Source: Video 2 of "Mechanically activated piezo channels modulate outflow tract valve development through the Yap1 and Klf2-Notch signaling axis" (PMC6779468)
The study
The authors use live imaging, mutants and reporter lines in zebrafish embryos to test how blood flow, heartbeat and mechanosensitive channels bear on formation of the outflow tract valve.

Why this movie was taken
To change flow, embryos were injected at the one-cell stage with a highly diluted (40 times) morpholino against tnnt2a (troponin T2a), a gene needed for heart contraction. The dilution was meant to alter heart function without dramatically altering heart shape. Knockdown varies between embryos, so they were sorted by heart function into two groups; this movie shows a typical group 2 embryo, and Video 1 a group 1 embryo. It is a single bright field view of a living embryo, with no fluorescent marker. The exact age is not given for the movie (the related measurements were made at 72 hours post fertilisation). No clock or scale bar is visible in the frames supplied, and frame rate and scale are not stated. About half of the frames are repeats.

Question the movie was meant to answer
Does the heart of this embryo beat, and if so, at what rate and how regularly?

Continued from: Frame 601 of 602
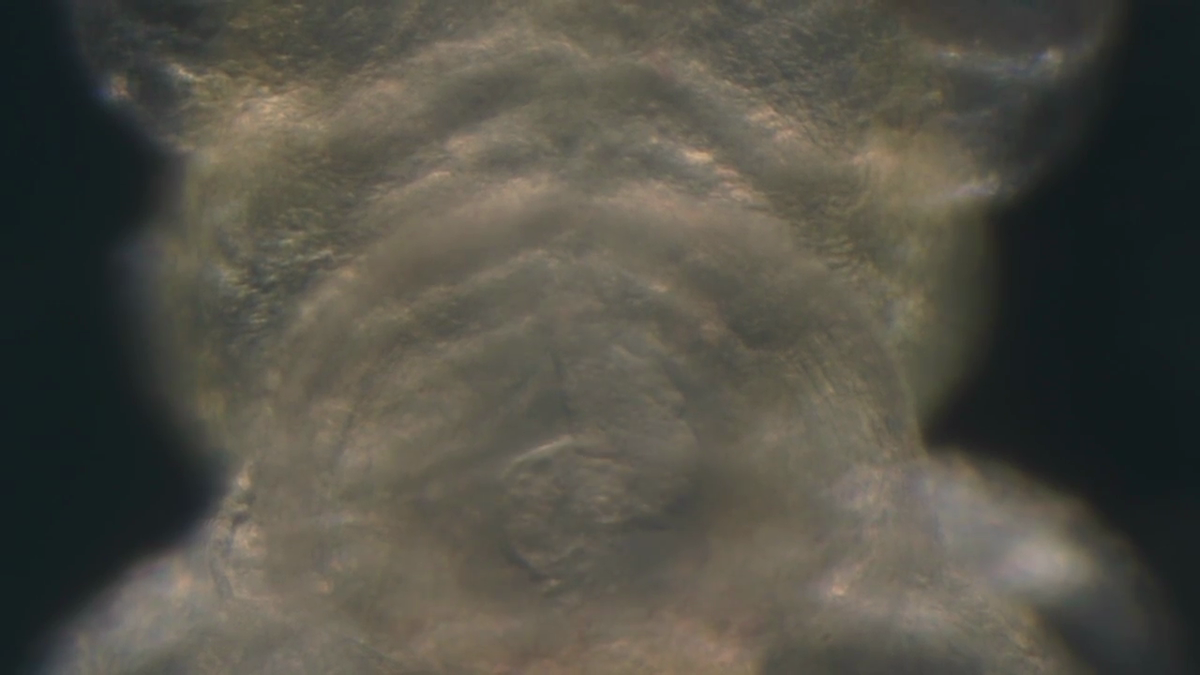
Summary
In this embryo, pacemaker-driven excitation probably triggers calcium release in cardiomyocytes, and troponin T2a that survives the diluted morpholino lets actin and myosin shorten them. The unlabelled heart beats from the first frames to the last. Its probable ventricular wall alternates between a folded, sharply ridged state (frames 1 and 601) and a smooth state with a broken ridge (frames 77 and 505), 34 times in 602 frames.

Within each beat the folds vanish in about two frames as the tailward edge bulges, then return over several frames, the lobe toward the embryo's right first. The folded wall then creeps outward until the next smoothing. Smoothing is most likely late filling pushed by the atrium, and folding the shortened ventricle. In 3-day hearts, filling is likewise rapid and systole slower (PMC8284633). Through roughly the first 380 frames, tissue headward and to the embryo's left moves opposite to this wall and may be the atrium.

Jaw, arches, fin bases and heart also drifted tailward together, fastest between about frames 380 and 455, so that displacement is whole-embryo movement. Chamber identity, blood flow and valve state were not resolved.

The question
Yes, this heart beats. The cycle averages about 17.8 frames, or 3.4 beats per minute for each playback frame per second. A real-time playback of 30 frames per second, which is not stated, would give about 101 beats per minute. The group 1 embryo of Video 1 cycles about every 13.1 frames. If both movies play at the same true speed, the group 2 heart is about a quarter slower, in line with the lower heart rate reported for partial tnnt2a knockdown (PMC3825550). One embryo per group cannot establish a difference.

The rhythm is close to regular: no arrest or dropped beat occurs, and intervals vary by about 0.7 frame, less than the two-frame spacing of distinct images. One interval of about 20 frames followed by one of about 16, near the end, could be a delayed beat or a timing fault. Atrial beating was not separated with confidence.

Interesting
1. The wall smooths faster than it refolds and stays folded for about two thirds of the cycle. The ventricle may remain small until a late atrial push fills it. Partial tnnt2a loss has been reported to reduce diastolic distensibility and slow both contraction and relaxation (PMC3825550), so a stiff wall might contribute. I am fairly sure of the asymmetry, but not of its cause. High-speed imaging of labelled myocardium and calcium, compared with uninjected siblings, would test it.

2. Tissue headward of the wall moves opposite to it. It could be the atrium, or a bulbus stretched by ejection and pulled back during filling. If it is the bulbus, the beating muscle may stretch valve-forming cells mechanically as well as through flow. The motion is clear in the first half of the movie; its identity is not. Chamber and endothelial reporters would decide.

3. Blood visibly alternates between two chambers in the group 1 movie, whereas here no comparable change in blood tint accompanies the beat. The group 2 heart may move few red cells, or thicker tissue, lighting, focus or age may hide them. My confidence is low. Tracking labelled red cells in both groups would show whether this regular beat drives flow through the outflow tract.

